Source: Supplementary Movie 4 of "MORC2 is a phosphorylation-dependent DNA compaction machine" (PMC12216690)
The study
The authors purify full-length human MORC2, an ATPase that binds DNA, from insect cells and ask how ATP and phosphorylation of its C-terminal domain affect what it does to DNA. No cells are filmed here; this is a test with purified components.

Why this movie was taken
It is one of a set comparing MORC2 variants on single DNA molecules. By file order and the supplement list, this one uses the "phosphodead" mutant (PD), in which six C-terminal serines that can be phosphorylated are changed to alanine. (The main text also cites this movie number for a side-flow test, so the match is not fully certain.) A 48.5-kbp lambda phage DNA is tethered to a glass surface by both ends and stained with Sytox Orange; the grey signal is DNA, and MORC2 itself is not labelled. In this assay 50 nM MORC2 is flowed in; the moment it arrives is not marked. Single panel, HILO fluorescence imaging. The printed clock runs from 00:00 to 01:00, presumably min:s. Scale bar 1 µm.

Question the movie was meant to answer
Does the phosphodead protein change the shape or brightness distribution of the tethered DNA, and if so, where and how fast?

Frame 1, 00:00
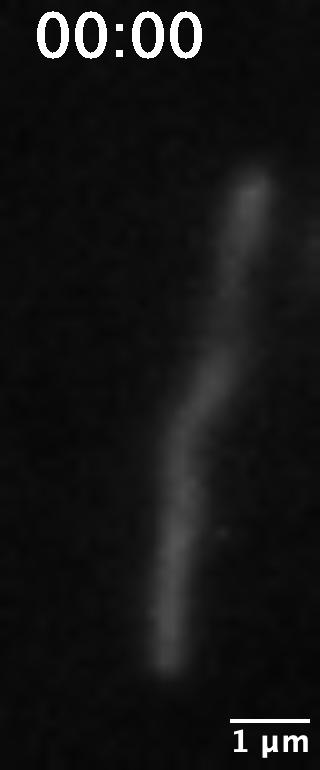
The system is one lambda DNA molecule held at both ends, offered to MORC2, a chromatin protein linked to gene silencing with the HUSH complex. In other work, MORC2's N-terminal GHKL ATPase modules dimerize when they bind ATP (PMC5811534), full-length MORC2 can bridge two DNAs (PMC11879086), and the related worm MORC-1 entraps and condenses DNA (PMC8277788). A MORC2 dimer with several DNA contacts could probably gather distant segments together. In the phosphodead mutant, six C-terminal serines can no longer carry phosphate, so the test is whether DNA compaction still works without those negative charges. Sytox Orange reports local DNA density: gathered DNA should become a bright spot while the rest of the tether thins, straightens and dims. MORC2 itself is unseen.

The DNA is now extended but slack. Its ends lie roughly 6 µm apart, against a contour of about 16 µm for 48.5 kbp, so it has ample spare length to be drawn into a cluster. The slack shows as a broad, blurred band with a bend near the middle, as expected of thermal motion. Stain is spread fairly evenly, with no compact focus and no end favoured. This fits DNA not yet condensed, though it cannot exclude MORC2 already bound without compacting it.

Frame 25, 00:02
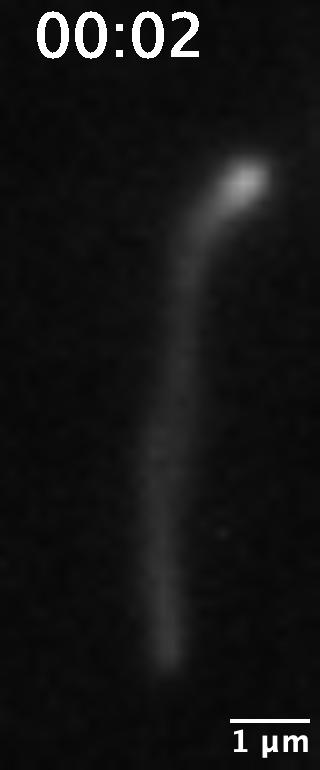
The DNA's slack is being swept to one end, most simply by buffer flow along the tether; nothing yet requires MORC2. For about 2 s the molecule only writhes, its bends shifting along the tether as slack DNA does, and the segment next to the upper anchor holds about a quarter of the stain. Between roughly 2.3 and 2.9 s that share climbs to nearly half. A bright focus sharpens at the anchor while the rest of the molecule dims, so DNA has moved into the focus from the remaining length, rather than more dye having bound.

Flow starting as the protein is injected would do this: drag pushes slack downstream until it piles up against one anchor. MORC2 bridging nearby segments there could look similar, with each captured segment making the next contact more likely. The tether outside the focus still curves and blurs, so much slack remains. A focus that persists and tightens would favour protein bridging; one that keeps opening and refolding while the slack stays at this end would favour flow.

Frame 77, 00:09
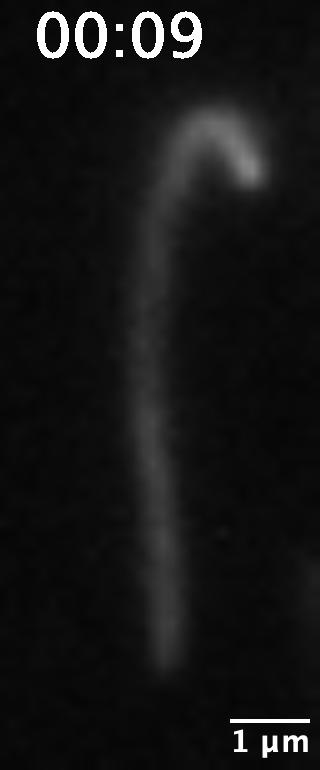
The DNA's slack stays pushed to the upper anchor but keeps changing shape, so it has not been locked into a compact cluster. The focus there lengthens at 3 s, opens at about 4.3 s into a hook that passes the anchor, rounds up again near 5 s and 7 s, and by 8–9 s has opened into a smooth, curved strand that arches past the anchor and hooks back to it. Stable bridges should have kept those segments together. Through all of this, about half of the stain remains at this end.

That combination, a steady share of DNA in a restless shape, is what buffer flow along the tether should give: drag carries slack toward one end and bows it beyond the anchor, while thermal motion folds and unfolds it. Overlap of folded segments could make a bright spot without condensation. Weak MORC2 bridges that form and break within seconds remain possible, and the protein may not have arrived. The anchors stay put, so the DNA remains tethered at both ends.

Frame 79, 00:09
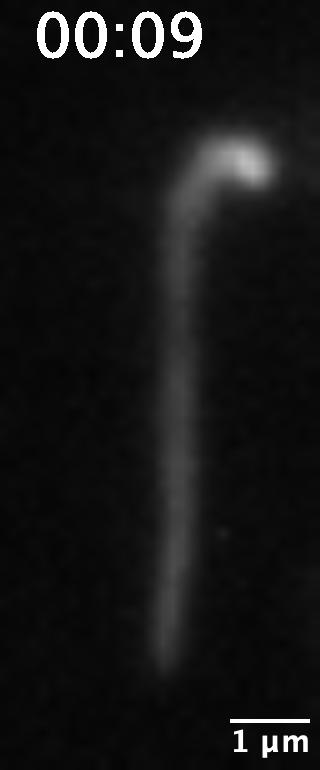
The DNA refolds beside its upper anchor in a fraction of a second, showing that the slack there is still free to move. The arch that extended past the anchor drops back and shortens, and its stain gathers into a bright patch at the tether point. That first step is the fast one; afterwards the patch holds about the same brightness while the long arm below straightens.

The speed suits polymer motion: in other work, lambda DNA relaxes over roughly tenths of a second. Probably the loop, pushed toward this end by flow, has folded back or tilted so that its strands overlap within the optical blur. MORC2 capturing the loop could give the same picture, but similar foci at 4 and 7 s reopened, so this one is not yet evidence of compaction. The long arm shows no clear, lasting dimming, as would be expected if a cluster were steadily drawing in its DNA. Persistence through the next fluctuations would be the better test.

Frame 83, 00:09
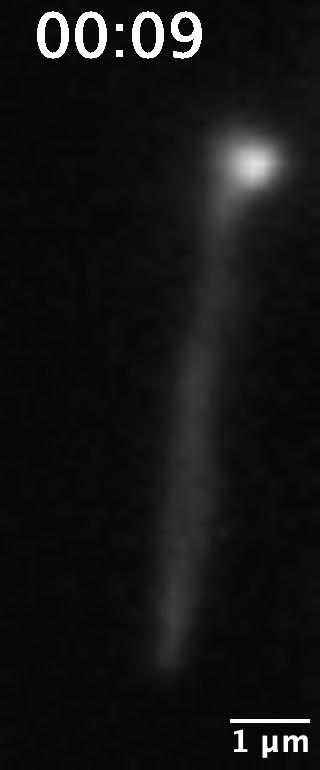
The slack DNA opens and refolds once more, so the patch in the last note fails the persistence test set there. Within a few tenths of a second, the segment next to the upper anchor blurs into a faint haze, reappears as a rounded arch, and narrows into a hairpin pointing past the anchor. Its strands can evidently still separate and slide, which stable MORC2 bridges spanning the loop should have prevented.

The last step is the fastest: between successive images the hairpin collapses into a round focus, brighter than the earlier patch. The long arm looks fainter but also broader, so its DNA may be partly smeared by motion rather than drawn into the focus. Probably the loop has recoiled or tipped toward the viewer, stacking its strands within the optical blur. A MORC2 dimer capturing the closely apposed hairpin arms would look the same at this instant. Only a focus that stays closed as the arm keeps moving would favour capture.

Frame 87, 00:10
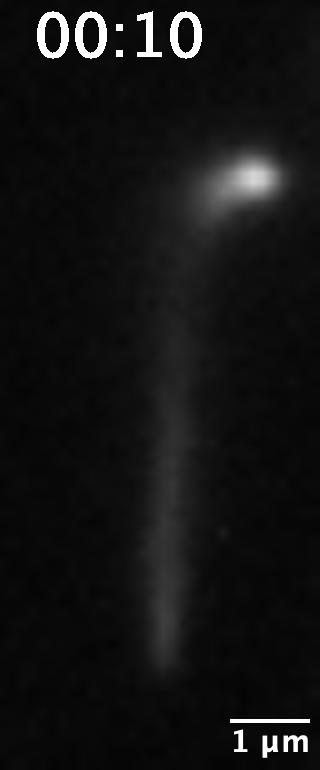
The DNA's folded end stays gathered at the upper anchor while the long arm swings beside it, so this focus has, for about half a second, met the condition the last note set for MORC2 capture. The evidence is weak, because earlier foci also lasted briefly before reopening. The focus also dims, brightens to its strongest and dims again between successive images, with no steady gain. DNA is therefore probably still moving within it or shifting in depth, rather than being reeled in.

In the last step, the arm bows sideways and bends sharply where it meets the focus. Stain stretches from the focus into a short tail toward the arm, and the stretch just beyond becomes faint. Probably some slack is slipping out of the fold while the neighbouring segment blurs through fast motion. Alternatively, a small bridged cluster at the anchor could be holding while free DNA bends around it. The lower arm shows no lasting straightening or tightening, so the tether still has slack to spare.

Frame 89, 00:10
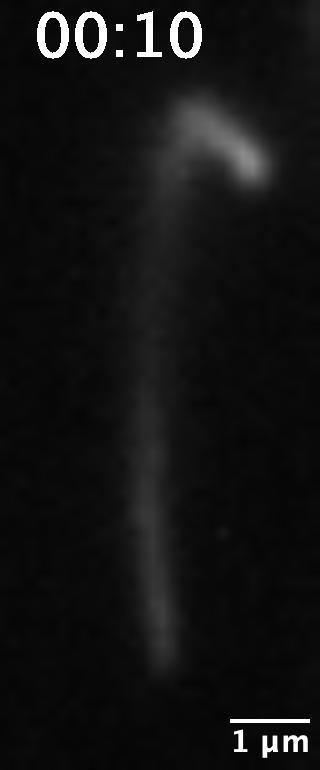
The gathered DNA unfolds again at the upper anchor, so the roughly half-second of persistence in the last note was not lasting capture by MORC2. In the first step, the fast one, the focus loses much of its peak brightness and stretches into a short rod pointing past the anchor. In the next step the rod lengthens and leans toward the long arm, forming a continuous hook about 1 µm long, while its peak brightness hardly changes. The same DNA is probably being spread over more length, since its stain falls as the fold extends.

Probably flow or thermal motion has pushed the slack back beyond the anchor, separating strands that had been stacked. The hook's anchored tip remains its brightest part, so a small bridged cluster could survive there, but strands still overlapping at the tether would look the same. The long arm still bows without clearly shortening or tightening, so there is no sign of DNA being reeled in.

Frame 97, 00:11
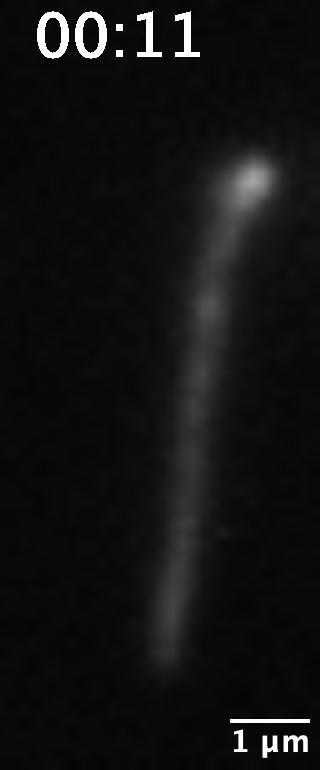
The DNA now takes a nearly direct path between its anchors and shows its first internal focus, together the first hint of MORC2 compaction. The hook first opens into a smooth arch, so no firm bridge held it closed, then shortens over a few tenths of a second. In the fastest phase the arch disappears: its DNA gathers into a bright focus with a short tail at the upper anchor, while the arm swings into line. In the last two images a small, faint focus sits on the arm about 1.5 µm from that anchor.

The anchor focus then shrinks and dims while the arm is brighter than when the hook was extended: the upper end's share of the stain falls from over half to about 40%. A cluster growing at the anchor should have drained the arm, so slack is instead leaving this end. Either flow eased and the polymer recoiled, or bridges forming along the arm have begun to pull slack out of the fold; less motion blur would also brighten the arm. The faint focus could be such a bridged site or a passing coil, and its persistence would tell.

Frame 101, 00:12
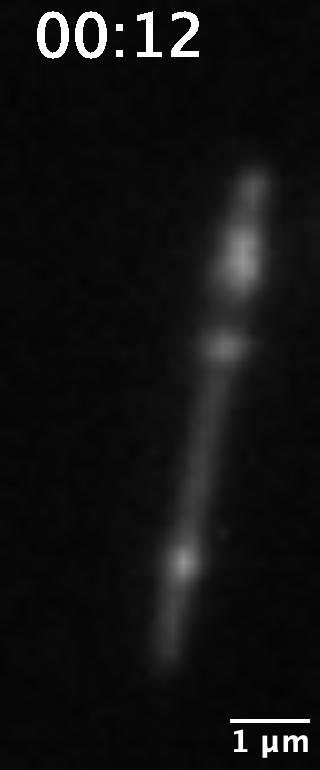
The DNA has begun to gather at several internal sites, the strongest hint so far that phosphodead MORC2 is compacting it. Over roughly half a second, the focus at the upper anchor unrolls into a rod along the tether, so no lasting bridged cluster held it there. The faint internal focus survives this: it travels about 0.5 µm away from the anchor, as slack feeds out above it, and brightens. In the last and fastest step, stain draws together into a large focus about 1 µm from the anchor, the travelling focus stands out about 1 µm further along, and a third appears near the lower end, sharpened from a diffuse brightening.

The DNA between them is now narrow and runs straight between anchors, so slack has probably been taken up into these clusters. A focus that keeps its identity while the chain slides is what MORC2 bridges holding particular segments would give, and freely moving slack would less readily form several compact foci. Flow could still have released slack from the upper end and bunched it briefly. Foci that persist while the tether stays straight would favour bridging.

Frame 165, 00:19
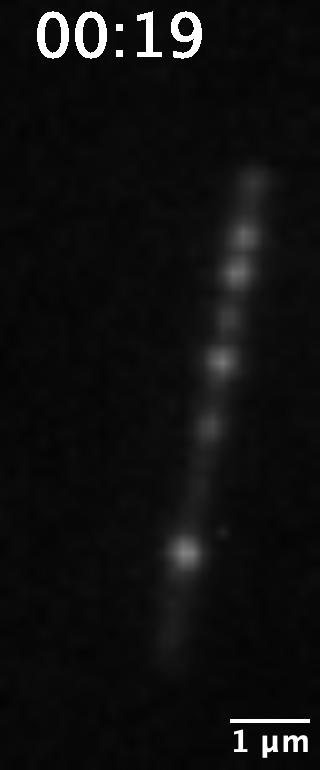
Phosphodead MORC2 has very probably now compacted the DNA, because the clusters pass the persistence test that every earlier fold failed. Within a few tenths of a second the broad upper gathering resolves into two compact foci, and two faint ones form further along, giving six in all. They then stay separate for some 6 s while the DNA between them remains narrow and straight. Free slack reopened within a second or so, so bridges probably hold each cluster; this leaves flow alone an unlikely cause. Gathering tails off after the tether straightens: the middle clusters still brighten until about 14 s, the sixth (middle) one about doubling. Rising tension in the fixed-end DNA probably then stops them.

A second change follows at 14–15 s. In under a second the molecule loses about a third of its stain, clusters and linkers alike, and the clusters shift about 0.1 µm toward the upper anchor, reaching 0.1–0.2 µm by 19 s. A spot on the glass keeps its brightness, so focus or illumination is not the cause, and the loss is too abrupt for ordinary bleaching. The DNA has probably lost dye, to a change of solution or to MORC2 binding. Losing the six phosphorylatable serines evidently does not prevent compaction, though this movie alone cannot show whether it strengthens it.

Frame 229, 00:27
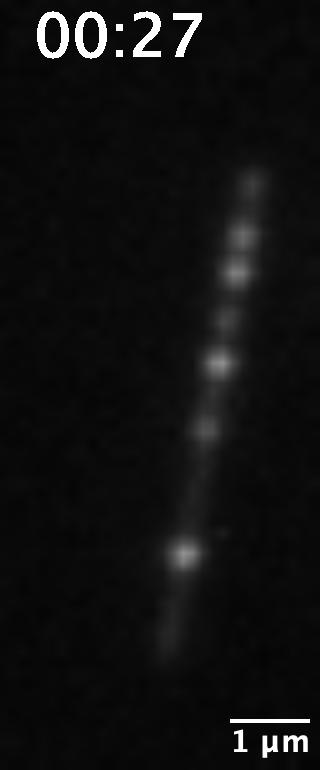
The compacted DNA has stalled in a stable state: the same six clusters keep their order and spacing for another 8 s, shifting by no more than about 0.05 µm. None merges, opens or gains stain at a neighbour's expense; the whole molecule regains a little stain, which bleaching could not do. The total lifetime of about 15 s strengthens the case for MORC2 bridging over folding of loose slack.

The linkers remain straight, including the long one above the lowest cluster, where no new focus forms. Probably tension between the fixed ends now balances the pull of bridging, so the clusters cannot draw in more DNA or reach one another. Individual bridges could still be exchanging within each cluster, unseen because MORC2 is unlabelled.

Sticking to the glass could also pin clusters, but they sway sideways together from image to image, by about 0.01–0.02 µm, most in the middle of the molecule and least at the upper anchor, like a string held at both ends. Most of the clusters are therefore probably hanging on the DNA rather than glued down.

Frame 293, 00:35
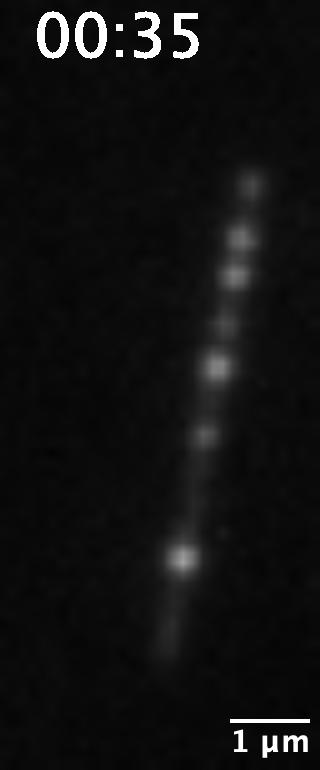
The compacted DNA stays largely stalled, now for more than 20 s in total, but makes one small rearrangement. At about 29–31 s most clusters shift together toward the lower anchor, by about 0.03–0.07 µm over the whole interval, and do not return. In the same 2 s a faint new swelling appears in the last stretch, about 0.5 µm short of the lower anchor, and stays. A spot on the glass holds still and the shift is smallest near the upper anchor, so this is not drift. No established cluster merges or opens, and the linkers stay thin and straight. I count seven clusters, including the faint one beside the upper anchor, plus this fainter eighth.

Probably a little DNA was newly gathered near the lower end, and because the ends are fixed, the rest of the chain was pulled toward it. The swelling holds only about 1% of the stain, so about 0.1 µm of DNA would be enough. Slippage through bridges elsewhere, supplying the slack, or a slight change in flow could also contribute. Movement of the chain as a whole also fits clusters held by tensioned DNA rather than glued to glass.

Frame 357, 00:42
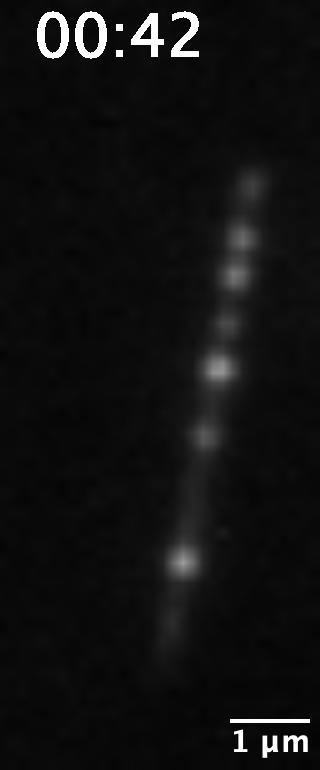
The compacted DNA stays stalled, now close to 30 s after the clusters formed: all seven persist in the same order, with the faint swelling near the lower anchor still present, and none merges, opens or shows lasting gain of stain at a neighbour's expense. Phosphodead MORC2 therefore probably holds what it gathered and draws in almost nothing more.

The one small change is a further creep of about 0.03 µm by the lowest cluster toward the lower anchor, mostly between about 36 and 38 s. The clusters above follow by only 0.01–0.02 µm in the same direction, and a faint spot beside the DNA, probably on the glass, stays put, so this is not stage drift. It weakens the idea that this cluster is stuck to the surface.

The whole chain thus continues the direction of the earlier step, more weakly. Probably bridges slip slightly under tension, or a little more DNA is taken up below; elastic stretch of the linkers could do the same. The amount is too small to read from the stain.

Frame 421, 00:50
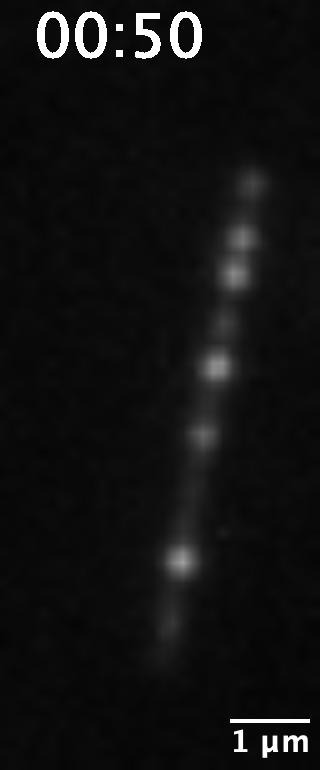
The compacted DNA did not visibly change: all seven clusters and the faint swelling near the lower anchor keep their order and spacing, now nearly 40 s after the clusters formed, with shifts of about 0.02 µm or less, too small to count as events. The lowest cluster stays where its earlier creep left it. The faint fourth cluster flickers, but neither neighbour steadily gains stain, so there is no sign of DNA passing between them.

This long hold suggests that phosphodead MORC2 resists the tension it has created. The linkers still carry roughly half of the stain, so if stain follows DNA, the clusters store about 8 µm of the roughly 16 µm molecule. The other half spans about 6 µm and is therefore not fully stretched, so the tension that stalls gathering is probably modest. Many bridges probably share the load, so individual ones could break and re-form without a cluster opening.

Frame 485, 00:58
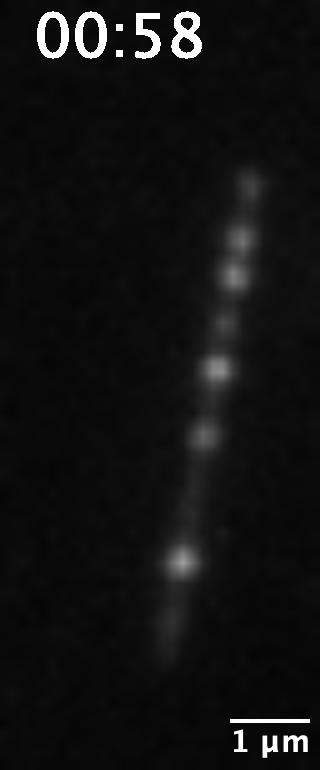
The compacted DNA remains in its stalled state, about 45 s after the clusters formed. All seven clusters and the faint swelling near the lower anchor keep their order, with shifts of about 0.03 µm or less, and none merges, opens or steadily gains stain. The faint fourth cluster varies between diffuse and compact, which is flicker rather than loss of DNA.

The contrast in timescales is informative: slack DNA gathered into clusters within one to two seconds, then hardly moved for most of a minute. Phosphodead MORC2 therefore probably bridges DNA quickly wherever slack allows, then holds it through many shared contacts once the fixed ends resist. Shortage of MORC2 could also contribute to the stall; sticking to the glass is less likely, because the clusters still sway together sideways. Without wild-type, no-protein or ATP comparisons, the movie cannot show whether the mutation speeds compaction or whether ATP is needed.

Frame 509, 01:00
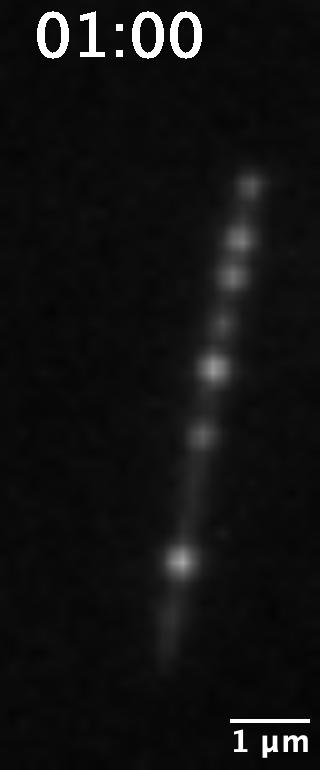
The compacted DNA holds its stalled state to the end of the movie, about 47 s after the clusters formed. All seven clusters and the faint swelling near the lower anchor keep their order and spacing along the tether, and none merges, opens or steadily gains stain. In the last image the middle clusters are displaced sideways by about 0.05 µm and those nearer the ends by less; a similar excursion half a second earlier had already returned. The molecule is swaying as one string, which shows that its middle clusters hang on taut DNA rather than sticking to the glass.

Taken together, slack that folded and reopened freely for about 11 s was gathered at several sites within one to two seconds, then stayed gathered. Phosphodead MORC2 probably arrived or reached a critical number of bridges around then, and tension between the fixed ends stopped further gathering. The six serines therefore need not carry phosphate for compaction. Whether removing them makes MORC2 faster or stronger needs the wild-type comparison.

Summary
One lambda DNA molecule, fixed at both ends about 6 µm apart but roughly 16 µm long, starts slack and evenly stained (00:00). From about 00:02 to 00:11 nearly half of its DNA is held beside the upper anchor, folding into bright foci and hooks, as at 00:09, that reopen within about a second. Buffer flow with thermal motion probably explains this. Companion movies with variants N39A, S87A and 1–603 show DNA swept to one anchor in the same way for tens of seconds, without lasting clusters.

From 00:11 a first internal focus appears, and at about 00:12 the DNA gathers at several sites and straightens. Clusters grow until about 00:14; seven resolve, joined near 00:30 by a faint eighth swelling close to the lower anchor. They keep their order to 01:00, with only small shifts, and none merges or reopens. Unlabelled phosphodead MORC2 has probably bridged nearby segments at many sites, taking up slack until tension between the fixed ends opposed further gathering. The clusters sway sideways together, so most are probably not stuck to the glass. At 00:14–00:15 the whole molecule abruptly loses about a third of its stain and later regains some, which fits dye exchange rather than bleaching.

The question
Yes: the DNA changes both shape and brightness distribution. From a broad, bent band (00:00) it becomes a straight, thin chain with about half its stain in seven clusters (00:35, 01:00). The change takes one to two seconds from just before 00:12, at several sites, mostly in the upper half; the bright spot at 00:09 is a reversible fold. The movie answers clearly where and how fast the DNA changed, but only partly whether phosphodead MORC2 caused it. The protein is unseen, its arrival is unmarked and the variant's identity is not fully certain. The companion movies argue against flow alone. The wild-type movie also ends in lasting clusters, but there two form after about 33 s and draw together; one molecule each, with different tether lengths, cannot show what the mutation alters.

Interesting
First, compaction starts abruptly at several sites. MORC2 may need a critical number of bound molecules, or may have just arrived: the dye background falls between about 00:08 and 00:12, perhaps as new solution reaches the DNA. The abruptness is clear, the cause is not. Labelled MORC2 at several concentrations would separate binding from bridging.

Second, five of the seven clusters lie in the upper half and a sixth near the midpoint, on the side where slack had gathered. Clusters may record where DNA was loose; sequence preference is less likely, since other work suggests MORC2 does not bind specific sequences (PMC11879086). From one molecule, my confidence is low. Reversing the flow and mapping many DNAs of known orientation would test this.

Third, neighbouring clusters never merge, yet most shift slightly toward the lower anchor at 29–31 s, just as the faint swelling forms there. Tension may stall the clusters, while a little DNA is still taken up where it can be; a flow change could contribute. I am moderately confident in the stall, less in the link between shift and swelling. Varying end-to-end distance, pulling with optical tweezers, and washing out free MORC2 would test it.

